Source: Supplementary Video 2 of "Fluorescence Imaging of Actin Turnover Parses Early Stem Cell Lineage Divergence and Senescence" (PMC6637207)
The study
The authors use SiR-actin, a cell-permeable probe that becomes about 100 times more fluorescent when bound to F-actin, to follow actin turnover in live human bone-marrow mesenchymal stem cells given different culture media.

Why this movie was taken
It belongs to the association version of the assay. Cells start unstained, and medium containing SiR-actin is added as imaging starts. Two panels are labelled in the frames: left BA (basal growth medium), right AD (adipogenic medium: basal plus dexamethasone, insulin, isobutyl-methyl-xanthine and indomethacin). The signal should be SiR-actin, a far-red dye; it appears to be displayed in green, but the paper does not state the movie's colours. The methods describe confocal time-lapse with a 10x objective, the same fields imaged repeatedly. A clock in minutes is printed in each panel, starting at 0 min; the last frame supplied also reads 0 min, so the movie may loop. Interval, total duration and scale are not given.

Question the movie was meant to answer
How does SiR-actin fluorescence change over time after the probe is added, and does it differ between the two media?

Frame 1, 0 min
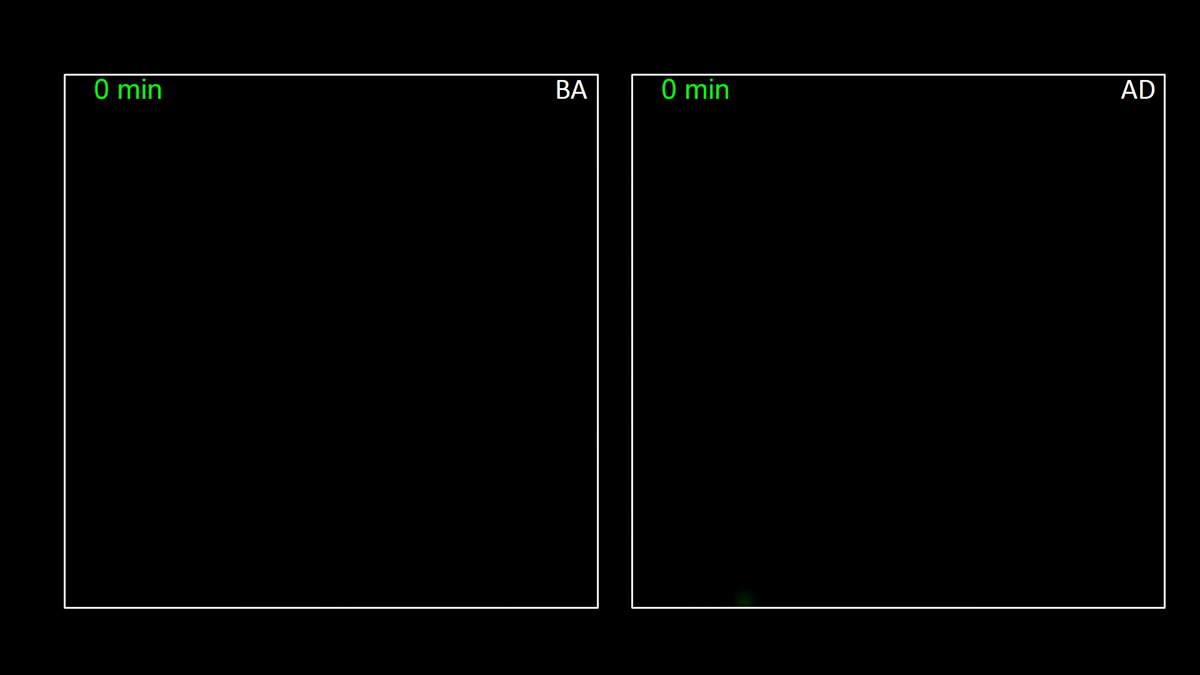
The system is the actin cytoskeleton of human bone-marrow mesenchymal stem cells, which normally spread flat on their substrate and span themselves with contractile stress fibres, bundles of F-actin and myosin II anchored at focal adhesions. Subunits in these filaments are continually exchanged with the G-actin pool. In other work, adipogenic differentiation involves dismantling stress fibres in favour of cortical actin as cells round up, so actin turnover may differ between basal medium and the adipogenic cocktail, where dexamethasone, insulin, indomethacin and cAMP-raising isobutyl-methyl-xanthine act together.

SiR-actin, built on the F-actin binder jasplakinolide, must cross the membrane, find filament sites and bind before it fluoresces strongly. The rise in signal will therefore combine probe entry, any efflux, the amount of F-actin and access to its binding sites; it is not a pure readout of polymerisation. The probe can also stabilise filaments.

At 0 min almost no probe is bound: neither population shows fibres or cell outlines, although the cells presumably already contain abundant F-actin. The darkness reports unlabelled actin, not absent actin. One faint, diffuse spot in adipogenic medium has no cell shape and may be dye aggregate or a dying cell, so it says nothing yet about a medium effect.

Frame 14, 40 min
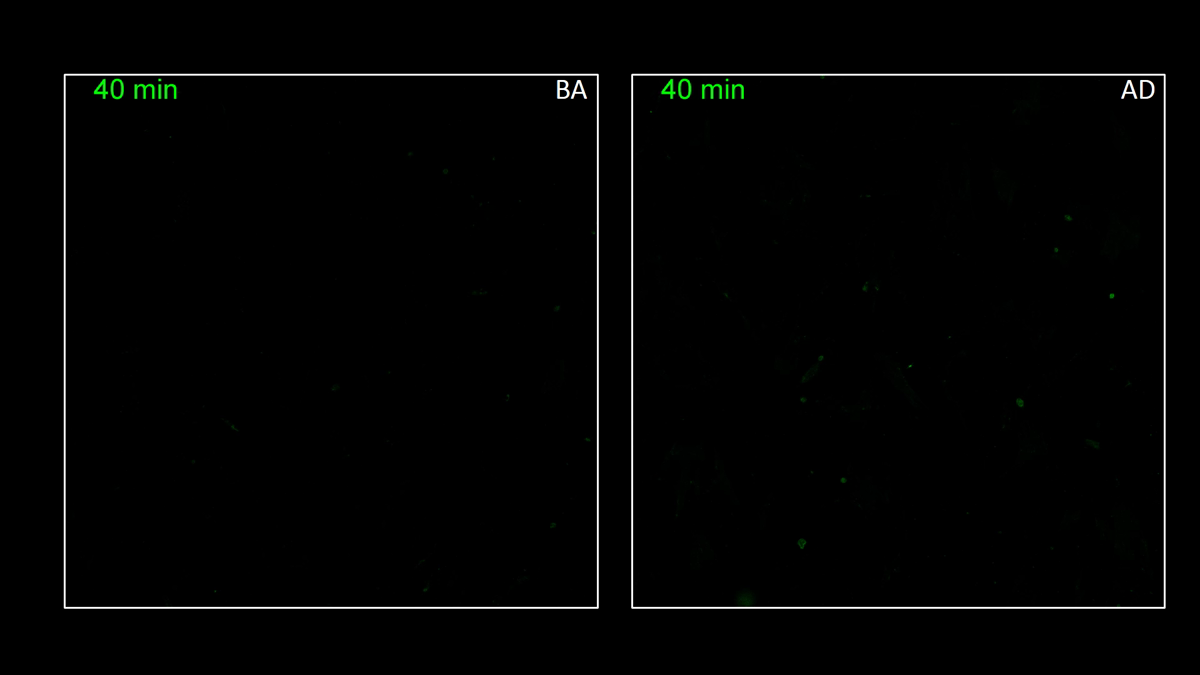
SiR-actin is now entering the cells and finding filaments, and label is building sooner in adipogenic medium. By 20 min small compact bodies have picked up signal there. By 40 min most of these are brighter, another bright one has appeared, and very faint elongated or broad patches suggest that spread stem cells are starting to label. In basal medium there are only sparse, dim specks.

The compact bodies are probably rounded or dying cells, or fragments: a thick cortex concentrates F-actin in a small area, and a leaky membrane would admit probe quickly. They are therefore poor evidence for turnover. The faint spread cells are more informative, because their large, thin bodies must fill through an intact membrane.

The early lead in adipogenic medium could mean more accessible binding sites through faster subunit exchange, but also more F-actin, easier entry or weaker efflux, perhaps altered by the drugs. The diffuse spot seen at 0 min has barely changed, which favours pre-existing fluorescence over new actin binding.

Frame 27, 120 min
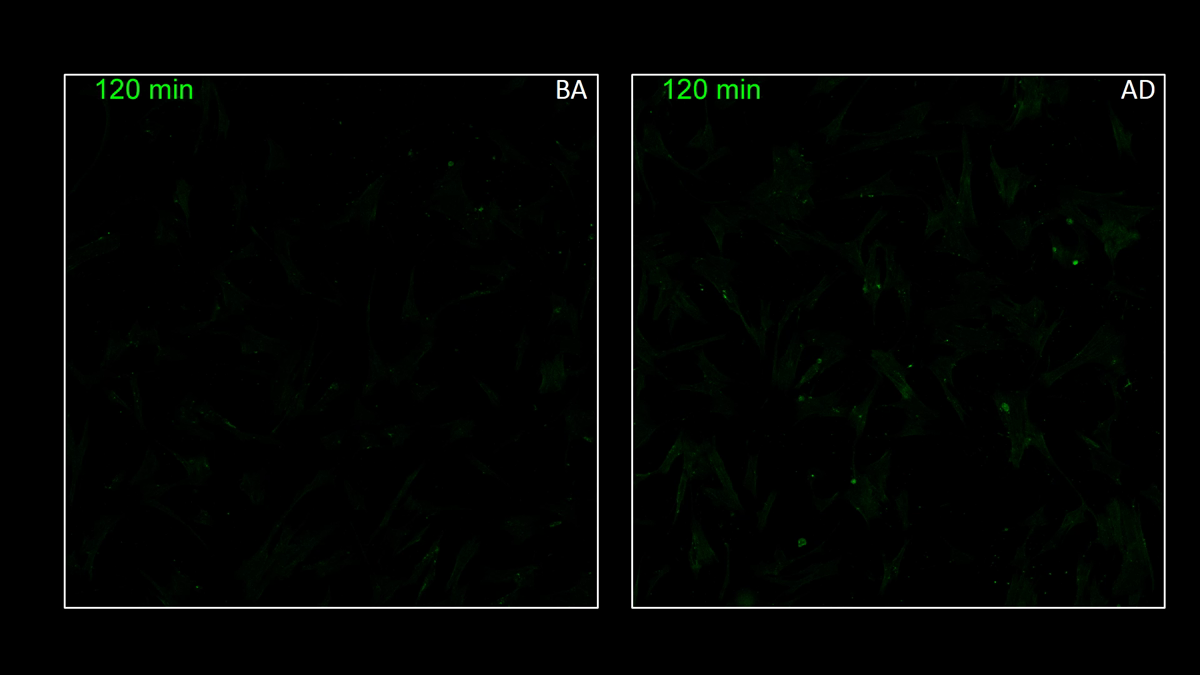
SiR-actin has now reached F-actin throughout the spread stem cells of both populations, with adipogenic cells still ahead. Broad, elongated and branched bodies emerge there by 50 to 60 min and keep brightening in nearly the same places and shapes, so the probe is revealing an existing cytoskeleton rather than cells newly spreading. Basal cells become recognisable mainly between 60 and 120 min, and at 120 min look roughly like adipogenic cells at 60 min: a slower rise, not a failure to label.

Faint lengthwise streaks in both media are probably stress fibres. Adipogenic cells remain flat, some with long thin processes, so their stronger label does not reflect rounding. Faster subunit exchange could expose more binding sites, but F-actin content and probe entry or efflux remain alternatives.

Some compact bodies now prove to lie on or within spread cells, so the earlier reading of separate rounded or dying cells is too broad; attached debris or internal probe accumulation may explain these.

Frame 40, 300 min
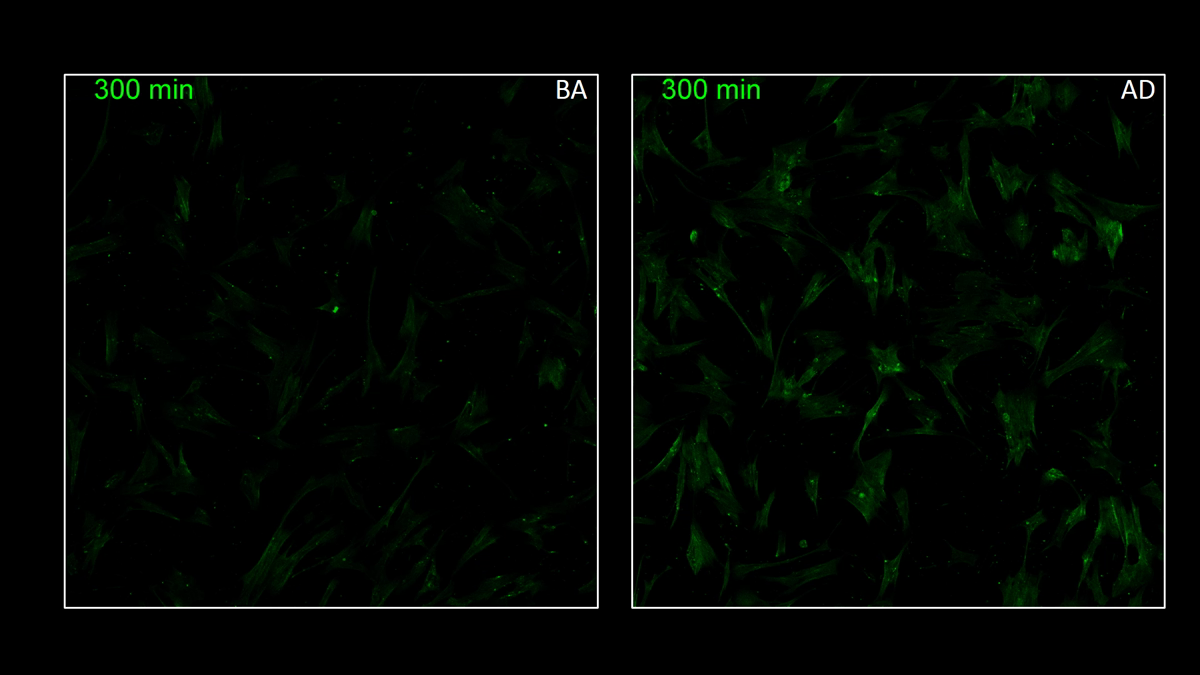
SiR-actin keeps accumulating on F-actin in both populations, but the two curves now bend differently. Adipogenic cells gain label at an almost steady rate, only about 15% slower in the hour to 300 min than in the hour to 120 min, whereas the hourly gain of basal cells has halved. Basal cells at 300 min only match adipogenic cells at about 120 min. Continued labelling over hours, in mostly unchanged cell shapes, fits slow probe entry and binding, with filament turnover perhaps exposing new sites. The early bend in basal medium suggests that probe gain is already being offset there by loss, or that fewer free sites remain.

Lengthwise fibres are now clear in many adipogenic cells and some basal ones, strengthening the stress-fibre reading. These adipogenic cells have therefore not broadly dismantled their fibres. Very broad, probably thin adipogenic cells stay dimmer than compact neighbours, so cell thickness also shapes the signal.

The cells remain motile. Between 180 and 240 min one elongated adipogenic cell retracts into a compact, star-shaped body, probably by actomyosin contraction, and by 300 min a spindle-shaped one rounds up into a small, very bright body. Concentrated actin may add to their brightness, so stronger label reflects compaction in a few cells, but not in most.

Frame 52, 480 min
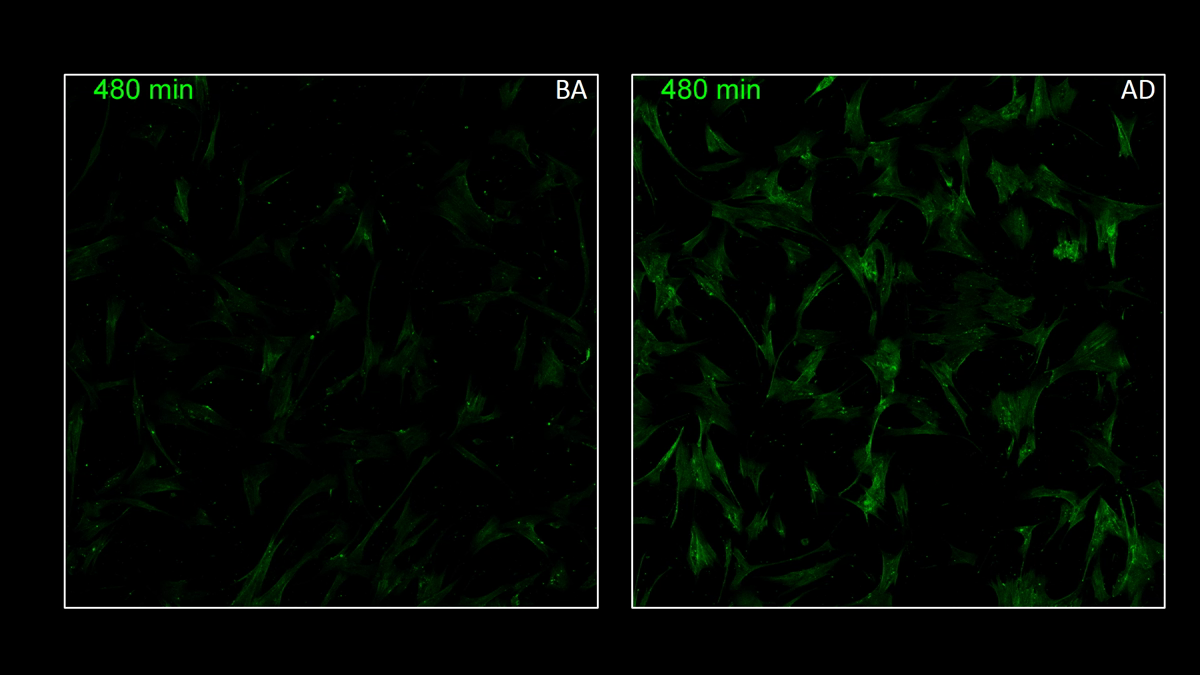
SiR-actin keeps accumulating on F-actin, and the adipogenic cells extend their lead. Averaged over each field, the adipogenic signal rises by nearly half between 300 and 480 min, about 1 unit an hour, while the basal signal still rises by about 30% but ever more slowly. At 480 min basal cells have not yet reached the adipogenic level of 180 min. This is more than a short delay. Faster filament exchange could explain quicker labelling, but a larger F-actin pool or weaker probe efflux in the adipogenic cells fits the widening gap more easily.

Stress fibres sharpen in many adipogenic cells, which stay spread, so early adipogenic exposure has not visibly dismantled them. Labelling has not frozen the cytoskeleton either. The adipogenic cell that was rounded and bright at 300 min flattens from 360 min into a thinner, dimmer polygon and elongates again by 480 min, with no sign of division, so some compact bodies are living cells, not debris or dying ones. The star-shaped cell broadens again, a cell below it compacts between 420 and 480 min, and neighbours draw apart around a rounded gap with concave edges, probably under actomyosin tension.

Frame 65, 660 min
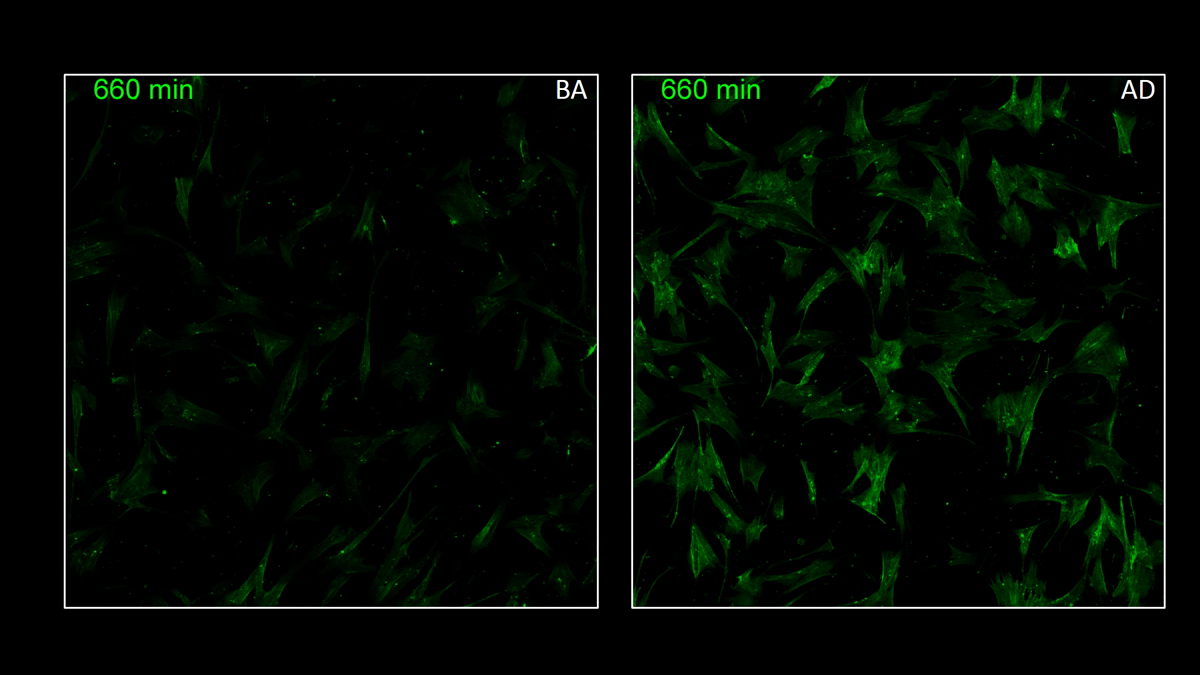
SiR-actin labelling is levelling off in basal cells while adipogenic cells keep gaining. The adipogenic signal rises by another quarter between 480 and 660 min, only a little slower than before; the basal signal rises by about a tenth, almost all of it by 600 min. The difference therefore widens. If both populations were only filling at different speeds toward one endpoint, basal cells should be the ones still climbing, but the reverse is seen. This weakens faster filament exchange as the sole explanation and favours a larger F-actin pool or better probe retention in adipogenic cells. Bleaching or probe depletion could help flatten the basal curve, though neither stops the adipogenic rise.

Adipogenic cells remain spread, with parallel stress fibres sharper in broad, fan-shaped cells. A long process joining two cells persists at 540 min but is gone by 600, probably after its adhesion released and actomyosin pulled it in. The rounded gap between neighbours shrinks to about half its 480 min area by 660 min as cell edges advance into it, but stays open. A second gap, beside the lost process, narrows to a small hole. Protrusion and contraction therefore continue despite bound, potentially filament-stabilising probe.

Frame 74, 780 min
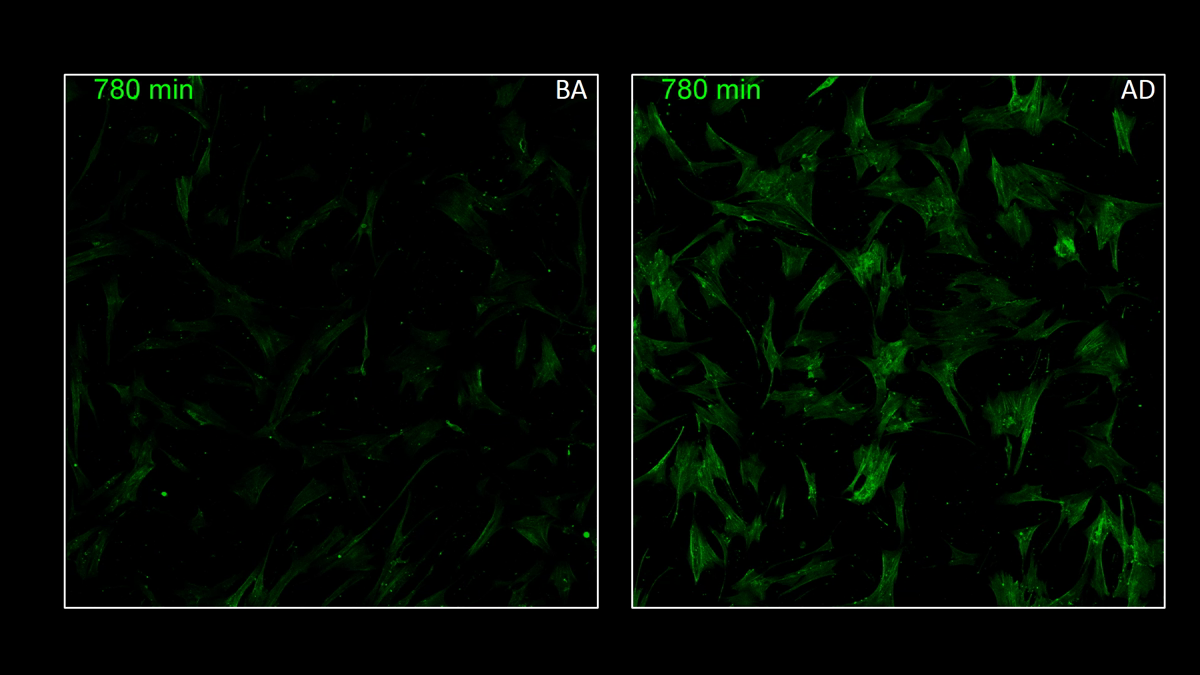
SiR-actin labelling has plateaued in basal cells but not in adipogenic ones. Between 660 and 780 min the basal signal changes by only about 2%, while the adipogenic signal rises by another 10% at a nearly constant rate, taking it to about 3.5 times the basal level across the field. Basal cells have probably reached a balance between probe gained and probe lost. Adipogenic cells are still filling, which suggests that they have more binding sites, lose probe more slowly, or both. Bleaching or probe depletion could contribute to the flat basal curve.

Individual cells still reshape. One spindle-shaped adipogenic cell collapses into a small body by 720 min, then flattens into a short, broad cell by 780. Another keeps its rear corner until 720 min, then pulls it in and curls into a brighter body, probably as adhesions release and actomyosin packs the same filaments together. In basal medium, a central cell loses most of its long, thin process between 720 and 780 min, so retraction is not specific to adipogenic medium. Most adipogenic cells still keep parallel stress fibres, so neither the cocktail nor the probe has visibly dismantled or frozen them.

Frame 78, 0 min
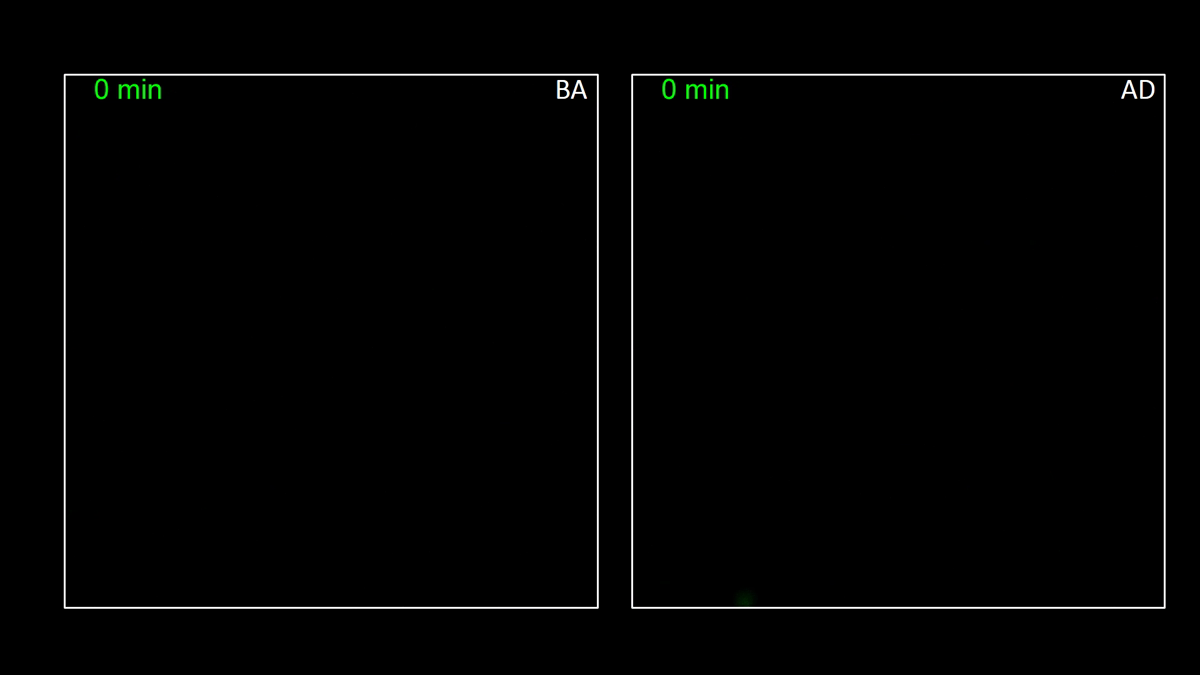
The cells have not lost their actin or released the probe. The clock is back at 0 min, and the same faint, diffuse spot lies at the edge of the adipogenic field, so the movie has looped to the unlabelled starting state. The dark frame therefore says nothing about filament disassembly, SiR-actin dissociation or cell death after 780 min.

As a baseline it is useful. Both populations start equally dark at this display setting, so the cell bodies and stress fibres seen at 780 min owe their signal to SiR-actin gained during the recording, not to strong autofluorescence or earlier staining. The adipogenic cells' advantage likewise arose during labelling, with an earlier, steeper rise that had not ended at 780 min, when basal cells were already flat. Quicker filament turnover could steepen the rise, but alone it should also bring cells to their endpoint sooner, and the adipogenic cells are later to level off. F-actin content or probe uptake and retention therefore probably differ too. This movie cannot separate these, and one field per medium does not show how much cultures vary.

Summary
Stem cells in both media carry actin filaments that exchange subunits with a G-actin pool. SiR-actin enters and fluoresces on binding F-actin, so rising signal combines uptake, efflux, filament content and site access. At 0 min both populations are dark. Compact bodies label first in adipogenic medium, by 20 to 40 min. Spread adipogenic cells become clear by 50 to 60 min, and basal cells mainly between 60 and 120 min. Both brighten over the following hours in broadly retained shapes, which suggests that the probe mostly reveals existing actin. Basal cells gain ever more slowly and are flat by about 660 to 780 min. Adipogenic cells slow much less and are still gaining about 5% an hour at the end, when their field is about 3.5 times brighter. Most adipogenic cells remain spread with lengthwise bundles, probably stress fibres, while individual cells retract, round up, flatten and narrow gaps. The final dark frame is the loop returning to 0 min.

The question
SiR-actin fluorescence rises from near zero in both media. Adipogenic cells label earlier, with about twice the steepest hourly gain, and to a higher level; the ratio to basal grows from about 2.4 at 120 min to 3.5 at 780 min. Basal cells plateau, adipogenic cells do not within this recording. Basal cells reach half of their final signal at about 205 min, adipogenic cells at about 305 min, so steeper labelling does not mean quicker completion. The movie answers the descriptive question clearly for these two fields, but not how much cultures vary, and dim basal cells may be under-represented at this display setting. It does not establish faster actin turnover, because F-actin content, cell thickness, probe entry, efflux or bleaching could contribute.

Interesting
First, basal cells level off low while adipogenic cells keep filling. In simple uptake and loss, a higher and later endpoint points to slower probe loss or more binding sites. The paper's other movie agrees: pre-labelled cells start similarly bright, but by 780 min basal cells keep roughly a tenth of their displayed signal and adipogenic cells about a third. Efflux is a real candidate: SiR-actin needs the pump inhibitor verapamil to label some cell lines well [PMC12684325], and indomethacin, part of the adipogenic cocktail, blocks the pump MRP [PMC2063393]. Whether these stem cells export the probe that way is a guess. Phalloidin staining of fixed sister cultures would compare F-actin; verapamil, or indomethacin added alone to basal medium, would test export.

Second, cells keep moving after labelling: a long process disappears between 540 and 600 min, and a gap between neighbours halves in area between 480 and 660 min. Enough actin probably remains dynamic despite a jasplakinolide-derived probe. I am confident of the movement, but not that its rate is normal. Unstained controls, a probe dose series and myosin inhibition would test this.

Third, compact bodies label before spread cells, and some lie on or within cells. They may be a mixture of rounded cells, debris and internal vesicles holding probe; this is uncertain. Higher-resolution imaging with membrane, lysosome and viability dyes, plus phalloidin after fixation, would separate them.

